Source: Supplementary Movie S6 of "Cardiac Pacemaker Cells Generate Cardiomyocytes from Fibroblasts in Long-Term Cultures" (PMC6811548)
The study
The authors isolate sinoatrial node cells (the heart's pacemaker cells) from adult guinea pigs, culture them at low density for up to several weeks, and study the spontaneously beating cell clusters found in these cultures: which cells they contain, where those cells come from and how the beating is driven.

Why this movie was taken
It is part of the tests of how beating is organised within a cluster. Individual cells picked out as possible drivers of the beating are physically destroyed with the tip of a glass patch pipette while the surrounding cluster is filmed. The view is a single panel of transmitted light, apparently phase contrast, in greyscale; there is no fluorescent marker, so beating can be seen only as movement of the cells. No clock, label or scale bar is visible in the two frames checked. The age of this culture, the frame interval and the scale are not stated. The file holds 1317 frames.

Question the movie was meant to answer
Does destroying individual cells affect the beating of the rest of the cluster, and if so, how?

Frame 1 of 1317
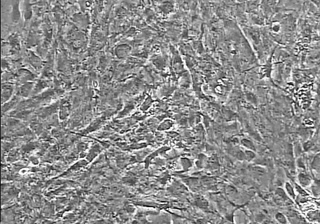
The cells here are a spontaneously beating cluster grown from the guinea pig sinoatrial node, the tissue that sets the heartbeat. In the intact node, pacemaker cells depolarise on their own between beats through the funny current, calcium released from internal stores and the sodium-calcium exchange it drives, until calcium channels fire an action potential. Gap junctions pass that current to neighbours, and calcium entry makes the myofilaments shorten. A cluster could therefore be led by one or a few fast cells, or its rhythm could be shared among many coupled cells; destroying candidate drivers one by one tests which.

At the start the cluster is a crowded, nearly continuous sheet. Slender, phase-bright spindle cells and long processes thread between broad, flat cells, some with oval outlines that are probably nuclei, and a branched, star-shaped cell stretches arms over its neighbours. Small bright-rimmed bodies and granular patches may be rounded or dying cells, or debris. Shape alone cannot separate pacemaker cells from fibroblasts or other cell types that share such cultures. No pipette or obvious fresh wound is recognisable, so this probably shows the cluster before injury. Contraction needs successive frames, so its rhythm and any leading cell remain unknown.

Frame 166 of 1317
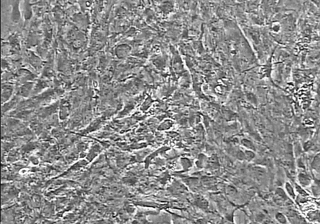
The cluster is beating regularly, and two joined groups of cells do the work. One fills the dense central patch beside the oval cell; the other runs from it along the long spindle-shaped process. Both shorten briefly and recoil fully, about fifteen times in this interval, once every 11 frames or so. Each twitch is small, presumably because calcium-driven shortening works against firm attachment to the dish and to neighbours.

The two arms keep one rhythm without dropping a beat, which fits gap-junction coupling, although pulling alone could also link their movements. The central patch, with the bridge of cells leading from it, moves slightly ahead of the spindle arm, by 3–4% of a cycle. The pacemaker may therefore lie in that patch, but mechanics could produce so small a lead.

Most of the sheet, including the star-shaped cell and the distant flat cells, does not move with the beat; these cells may be fibroblasts or other non-contracting types. No pipette, tear or newly rounded cell appears, so this is the uninjured baseline.

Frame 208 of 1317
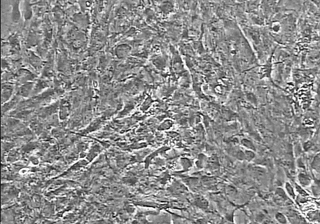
The cluster keeps its baseline rhythm, with four more beats at the same interval of about 11 frames. The central patch beside the oval cell and the arm along the spindle-shaped process shorten together and return to the same resting shape each time, so the shortening is elastic and leaves no lasting displacement.

The central patch again moves very slightly ahead. A fixed order of movement is what one pacemaking region exciting its coupled neighbours would give, but several cells entrained to one rate could look much the same; in models of coupled, unequal sinoatrial cells the whole sheet settles to a single rate (PMC9750028). Gap junctions cannot be seen here.

The star-shaped cell and surrounding flat cells stay still and attached, and no pipette or injury is present. The steady rhythm and unchanging resting shape give a clear reference: a pause, a lost territory or a sustained shortening would all stand out against it.

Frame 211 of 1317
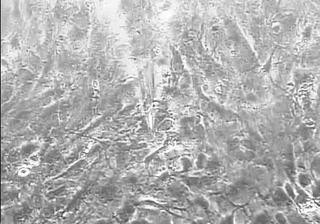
The cluster now faces its first visible challenge: the glass pipette has reached the dense central patch, its tapered tip ending among the textured cells just beside the oval, bright-rimmed cell. These cells belong to the part of the cluster that twitches most strongly and slightly ahead of the rest, so one of them is probably the candidate driver. The tip overlies them, but whether it touches or has pierced a membrane cannot be told. The oval cell, the spindle-shaped process and the star-shaped cell keep their places, with no clear recoil or tear. The general change in contrast comes with the pipette and altered illumination, so it is not evidence of injury; the abrupt switch is probably a cut, leaving the elapsed time unknown.

In heart muscle generally, a torn membrane lets calcium flood in, causing contracture and closing gap junctions, the 'healing-over' that isolates a damaged cell (PMC11432632). No such response is visible yet, and one switch cannot show whether the rhythm has changed.

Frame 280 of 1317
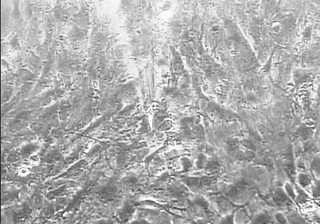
The cluster goes on beating under the pipette, so approach of the glass has not disturbed the rhythm. Both arms, the central patch beneath the tip and the arm along the spindle-shaped process, shorten and relax together about seven times, at the same interval of about 11 frames as before. The targeted cells are therefore still excitable, and still linked to the rest of the cluster. The patch again moves slightly ahead.

Towards the end the tip gradually narrows and the cells beside it, including the oval cell's edge, look slightly different at rest. The glass is probably being lowered onto them. Each twitch still reaches full size and relaxes completely, so any contact has not yet opened a membrane widely: a large leak should load the cell with calcium and prevent relaxation.

The oval, spindle and star-shaped cells keep their positions and contacts, and the still cells around the beating arms remain still.

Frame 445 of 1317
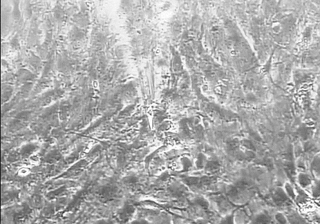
The cluster stops beating, and the targeted patch goes into contracture. The last full twitch in both arms falls near frame 292. The next beat fails, and from about frame 301 the central patch shortens slowly in the direction of its former twitches, passing twitch size by about frame 320. It levels off by about 345 and never relaxes. The strip beyond the tip turns coarse and beaded, and the bright process on the neighbouring flat cell bends. Calcium flooding through a ruptured membrane best explains such sustained shortening, though the rupture itself is hidden and calcium is not reported.

The arm along the spindle-shaped process behaves differently. It also stops, but stays relaxed, for at least a dozen missed beats. It was probably spared rupture yet silenced, either because the patch had been driving it or because the injury stunned it. In cultured heart muscle, killing one cell raises calcium in its neighbours and interrupts their beating for a while (PMC7771078).

The star-shaped cell and outlying flat cells hold their places.

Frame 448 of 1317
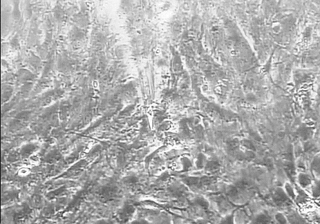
The cluster did not visibly change over this very short interval, which spans only about one distinct image. The central patch remains in contracture, with the beaded strip beyond the pipette tip and the oval cell's sharpened rim both persisting, and the arm along the spindle-shaped process stays relaxed and still. Slight differences along the oval cell's lower edge are no larger than flicker.

A patch that holds its shortened form without relaxing fits myofilaments locked by calcium overload or lack of ATP, rather than cells merely pressed by the glass, because pressure alone should not prolong a twitch-like shape. The spindle and star-shaped cells keep their contacts, so the injury is holding rather than spreading. One image is too short to show whether the silent arm is about to recover.

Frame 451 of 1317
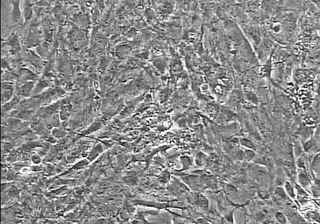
The cluster is now free of the pipette and remains a continuous sheet, with a coarse, granular patch where the tip had rested, around and beyond the oval cell. These are the cells that went into contracture under the glass; overcontracted myofilaments and swollen organelles would leave such a beaded, refractile body. The oval cell itself looks brighter and less cleanly outlined, so it may be injured too. Contrast and focus changed at the same moment and could exaggerate the graininess, but the contracture before it makes destruction much more likely than graininess alone would.

The switch is abrupt, probably a cut, so withdrawal of the pipette was not seen and the time elapsed is unknown; the silent spindle arm could have recovered or died meanwhile. The curved process just below, the long spindle-shaped process and the star-shaped cell all keep their places, so the neighbours have neither recoiled nor detached. Surviving attachment alone does not show surviving rhythm, and one image cannot show a beat.

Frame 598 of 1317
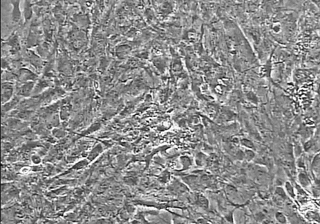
The cluster is beating again, but only in the arm the pipette spared. The cells along the spindle-shaped process, from beside the dark oval cell out to the small rounded bodies, shorten and relax about a dozen times, once every 12 frames or so, roughly a tenth slower than before injury. The cells they adjoin in the wrecked central patch keep a fixed beaded texture and show no beat at all.

The spindle arm can therefore pace itself. Its silence just after the injury was temporary, probably while its own slower pacemaking took over or a calcium load cleared. In heart muscle generally, calcium closes gap junctions to a damaged cell (PMC11432632), which would stop the dead patch draining current from the survivors; that seal cannot be seen here.

If pacemaking in the lost patch was faster, the slower rate is expected, since the fastest coupled cells tend to lead. Temperature, time or injury could also slow the beat. The star-shaped cell and outlying cells stay still, and the wound does not spread.

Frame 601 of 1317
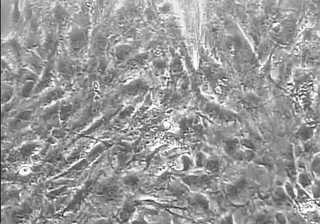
The cluster is about to be tested at a second site: the pipette is back, its tip now ending beside the slender, spindle-shaped process above the wrecked patch, several cell widths from the first target and close to the small rounded bodies. This lies within the arm that had gone on beating after the first injury, so the new target is one of the cells now keeping the rhythm. The first target was clearly not the only driver; other cells could pace themselves once it was lost. The second puncture can ask whether this arm in turn has an indispensable cell.

The first wound stays local: the beaded patch persists and the neighbouring cells and the star-shaped cell keep their contacts. The oval cell now shows a compact bright body, which could be a dying cell, but focus and illumination changed with the pipette's return. The switch is abrupt, probably a cut, so the time elapsed is unknown. No new tear or contracture is visible at the tip.

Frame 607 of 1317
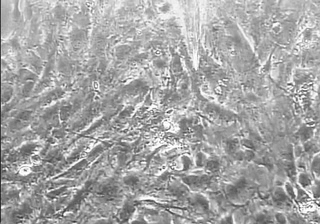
The cluster has not visibly been injured at the second site over these few distinct images. The slender process and small rounded bodies near the tip keep their outlines and contacts, the tip itself has not advanced, and the first wound stays beaded around its bright body without spreading.

Many flat cells on the side of the tip away from the star-shaped cell suddenly look paler, and their dark oval bodies lose contrast. Swelling or loss of cell contents can make cells fainter in phase contrast, but such a change should start at a wounded cell and move or distort its borders. Here cells far from the tip fade together while their edges stay in place, so altered illumination, perhaps from the pipette disturbing the fluid surface, is much more likely.

The narrow strip of cells beside the dark oval cell drifts back towards its resting shape, as it would at the end of a beat, but the lighting change makes this uncertain. The interval is shorter than one cycle, so it cannot show whether the arm's rhythm continues.

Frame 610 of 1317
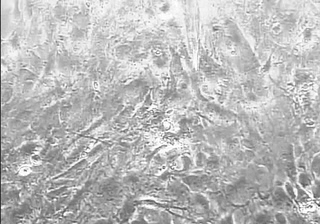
The cluster shows no clear response to the pipette over this very short interval, about one distinct image. The paling seen just before now covers most of the sheet, including cells around the first wound and on the star-shaped cell's side. Large flat cells toward the far edge lose the contrast of their dark oval bodies, while the broad cell beside the star-shaped cell stands out more.

Leakage or swelling from a punctured cell should begin at the tip and shift cell borders. Here distant cells change together and the spindle cells, fine processes and small bright-rimmed body stay in place, which strengthens the earlier reading of a lighting change, probably from the pipette disturbing the fluid surface.

The slender process at the tip remains attached, without recoil or rounding, and the first wound has not spread. The interval covers only about a quarter of a beat cycle, so stillness here is what even a regularly beating arm would show between twitches.

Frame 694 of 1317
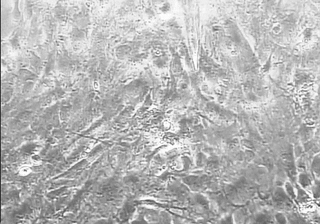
The cluster loses its rhythm a second time. At first the arm around the slender process beats under the pipette about every 11 frames, slightly faster than before the glass returned. The tip then sharpens and shifts slightly along, probably pressing into the cells. The last beat falls near frame 667, and none follows in this interval.

From about frame 676 the cells beside the tip, and those running toward the small rounded bodies, shorten slowly in the direction of their twitches and pass twitch size by the end. This repeats the first injury: arrest, then sustained shortening, best explained by calcium entering through a torn membrane, although the tear is hidden by the glass. The broad flat cell toward the star-shaped cell changes its bright margin over the same period and may be pulled by the contracting cells.

The narrow strip beside the dark oval cell also stops, but shortens much less, so it is probably silenced rather than ruptured. The first wound has not spread, and the star-shaped cell does not move.

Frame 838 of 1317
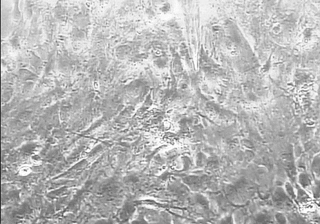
The cluster's second arm completes its contracture, while a small remnant shows it is still alive. The cells around the slender process go on shortening until about frame 720 and then hold, well beyond twitch size, without relaxing. Nothing in that arm beats again in this interval, so it is probably destroyed as a contractile unit even though its fine outline is still attached.

The narrow strip between the dark oval cell and the slender process behaves differently. It stays nearly relaxed, and twice, near frames 733 and 796, it gives one quick twitch and relaxes over the next images. The two twitches lie about 63 frames apart, five to six times the former beat interval. The strip can therefore still fire and contract without its neighbours, but very slowly at first, perhaps while depolarised or calcium-loaded by the injury next to it, or because its own pacemaking needs time to emerge.

The first wound keeps its extent, and distant cells change only in contrast.

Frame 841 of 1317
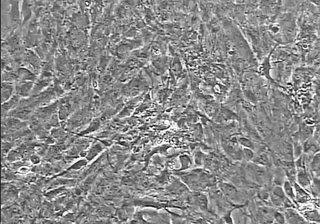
The cluster has now lost its second arm. With the pipette gone, the area where its tip had rested, between the dark oval cell and the broad flat cell, is coarse and beaded like the first wound, and the slender process there can no longer be followed as one continuous strand. The contracture seen under the glass, followed by swelling and breakdown, would leave this texture; sharper contrast may exaggerate it. The switch is abrupt, probably a cut, so the process was lost unseen and the time elapsed is unknown.

The damage stays in two patches that match the two arms which stopped beating. The star-shaped cell, the spindle cells outside these arms and the curved process below the first wound stay attached, without recoil. Cell outlines have returned across the sheet, which supports the view that the earlier paling was optical rather than swelling or leakage.

Whether the narrow strip beside the dark oval cell, which twitched twice under the pipette, has recovered a rhythm cannot be told from one switch.

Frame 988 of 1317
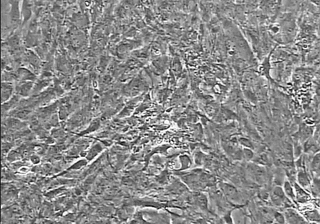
The cluster still beats, but only in its last remnant. The narrow strip between the dark oval cell and the second wound, reaching down to the short bright processes, twitches about seventeen times, once every 9 frames or so. It had managed only isolated twitches just after the second injury, so it has recovered fully enough to pace itself. Its rate is now faster than that of the intact cluster, which beat about every 11 frames.

A small group of cells can run faster once it no longer has to depolarise a large mass of coupled, slower or passive neighbours; that is one explanation. Partial depolarisation from nearby damage, or transmitter or other substances from injured cells, could also quicken it. If cells able to run at this rate were already present, coupling to the larger cluster had held them back.

Both wounds are motionless and keep their borders, so contracture there is complete, and the star-shaped cell and outlying cells do not join the beat. The rhythm has outlived two injuries in a shrinking territory.

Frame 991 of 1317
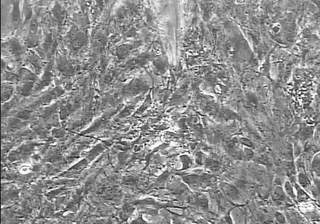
The cluster now faces a third test. The pipette is back, its tip ending beside the dark oval cell at the edge of the second wound. It lies directly over the narrow strip that was the only part still beating, so the target is the last surviving pacemaker of this view. Neither earlier target was indispensable, since this strip kept a rhythm after both were lost; if it too is destroyed, no known source of beating remains.

The dark oval cell, the pale wedge and the short processes below it keep their places, with no recoil, rounding or new granular patch at the tip, so no third injury is visible yet. Both wounds remain confined. The star-shaped cell's dark body has faded, but its contrast changed with the pipette's return, as did that of the whole sheet, so this is probably optical. The switch is abrupt, probably a cut, and is too short to show a beat.

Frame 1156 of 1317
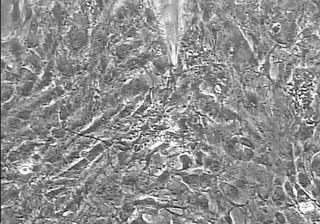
The cluster loses its last beating cells. The narrow strip beside the dark oval cell at first twitches regularly under the pipette, about every 11 frames, slower than before the glass returned. The tip narrows from about frame 1027 as it is lowered, and the twitches continue at full size until about 1060. When the tip shifts again between about 1063 and 1078 the beat becomes irregular and fails.

The strip below the tip then shortens and stays shortened, levelling off by about frame 1110 at nearly twice its twitch size, and no twitch follows. Arrest with sustained shortening has now occurred at all three sites, and calcium entry through a torn membrane again explains it best. Part of the early displacement here comes from the moving glass itself, but the shortened state outlasts that movement.

The pale wedge and short processes stay attached, and both older wounds keep their extent. No other cells take up a rhythm in this interval, so the strip's destruction leaves the visible cluster silent.

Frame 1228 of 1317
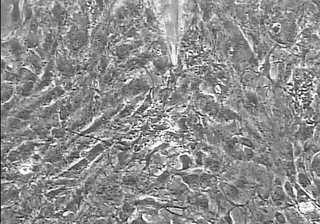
The cluster is silent while the pipette stays beside the dark oval cell. The narrow strip remains in contracture, holding its shortened form without a single twitch, and neither of the older wounds moves. Had the rhythm continued at any of its earlier rates, this interval would contain six to eight beats.

Sustained shortening without relaxation fits cells whose myofilaments are locked by calcium overload or lack of ATP. No neighbouring cell takes over, either because none of the remaining cells can pace and contract, or because survivors are still stunned, as after the earlier injuries.

The dark oval cell, the pale wedge and the short processes keep their borders and contacts. The slight differences among flat cells far from the tip, on the side opposite the star-shaped cell, are no larger than flicker and displace no edge, so they show neither a twitch nor spreading injury.

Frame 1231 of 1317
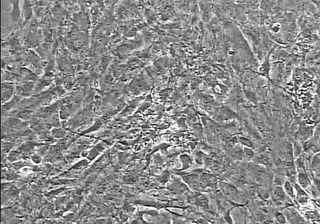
The cluster is free of the pipette again, with a third damaged area. Between the dark oval cell and the second wound, where the tip had ended, the cells are finely granular and their borders are harder to trace; these are the cells of the narrow strip that went into contracture under the glass. The pale wedge below is also less distinct, and a small dark, refractile body has appeared near the first wound's edge. Breakdown of the ruptured cells could leave such grain and debris. Contrast sharpened across the whole sheet at the same moment, so the texture alone is weak evidence, but the arrest and sustained shortening before it make destruction likely.

The switch is abrupt, probably a cut, so the time elapsed is unknown. The dark oval cell keeps its outline and the short processes below it stay attached, so the injury is local. The star-shaped cell's dark body has returned, which supports its earlier fading being optical. One switch cannot show whether any cell has resumed beating.

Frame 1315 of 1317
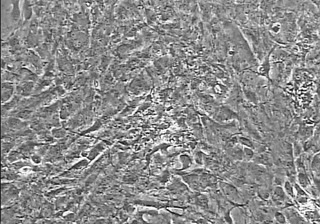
The cluster ends the movie attached but silent. No part of it twitches in any distinct image of this last stretch, which would hold seven to ten beats at the rates seen earlier. Even a territory as small as the narrow strip beat clearly before its injury, so the same beating should have stood out here. After the first two injuries a spared group of cells recovered; this time none does while the movie lasts. The three damaged areas probably contained all the cells in view able to pace and contract visibly, though later recovery, or electrical activity too weak to move a cell, cannot be excluded.

The fine grain between the dark oval cell and the second wound persists without spreading, and the older wounds keep their extent. The star-shaped cell and outlying spindle cells keep their contacts, and the flat cells on the far side differ only by flicker.

The rhythm therefore did not depend on one irreplaceable cell. It passed to successively smaller surviving groups, each able to beat alone, and ended when the last was destroyed.

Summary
Sinoatrial pacemaker cells depolarise spontaneously through membrane currents and calcium cycling, and gap junctions can couple them into one rhythm. Either a few leading cells or many coupled cells could drive such a cluster.

This movie has no clock, so times are frame numbers. The intact cluster beat every 11 frames or so (1–208) in two joined arms, the central patch by the oval cell and the cells along the slender process; the patch moved slightly ahead. The pipette then visited three sites, each in a part still beating. At the patch (211–448), beating stopped after 292, the patch went into contracture, and the slender-process arm fell silent but relaxed. That arm then beat alone, about every 12 frames (451–598). At the slender process (601–838), beating stopped after 667 and this arm went into contracture, while a narrow strip beside the dark oval cell gave two isolated twitches (733, 796). The strip then beat alone, about every 9 frames (841–988). At the strip (991–1228), regular beating lasted to about 1060, and contracture followed. No beat was detectable in 1231–1315.

Cuts separate these stretches, so recovery times are unknown. The rest of the sheet stayed attached.

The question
Yes, destroying cells affects the beating, but in two ways. The punctured territory stops at once, shortens and never beats again. The spared remainder pauses, or nearly so, and then recovers a rhythm of its own: the slender-process arm after the first injury, the narrow strip after the second. After the third injury nothing recovers before the movie ends.

No single target was therefore indispensable. At least three groups of cells could pace themselves, and together they kept one rate, as models of coupled, unequal sinoatrial cells predict (PMC9750028). The patch's slight lead and the pause after its loss suggest that it set the pace, but this is a guess: killing one cultured heart cell also raises calcium in its neighbours and interrupts their beating for a while (PMC7771078). Rupture and calcium entry were not seen directly, and one cluster gives no replicate or unpunctured control.

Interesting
1. Each injury silenced and shortened a whole territory, not just the spot under the tip, while the adjoining territory stayed nearly relaxed (301–345, 676–720, 1078–1110). Each territory may be one large cell, or several cells so well coupled that calcium spreads among them. Confidence is high for the observation, low for the cause. Dye injected into one cell, with membrane staining, would separate these.

2. The last remnant beat faster than the intact cluster (about 9 against 11 frames), although the first survivor beat slower (about 12). Release from the electrical load of neighbours, depolarisation by injury or released transmitter could explain it. Confidence is high for the rates if frames are evenly timed, low for the cause. Voltage imaging during reversible gap-junction block would test load without injury.

3. The star-shaped cell never moved with the beat, yet its body was broader by 841 and its arms were rearranged by 1231, while nothing changed within each stretch. It may be a motile cell such as a macrophage or fibroblast, and the cuts may hide considerable time. Confidence is moderate, because focus changed. Fixed-focus imaging, then staining for CD68, vimentin and HCN4, would test this.

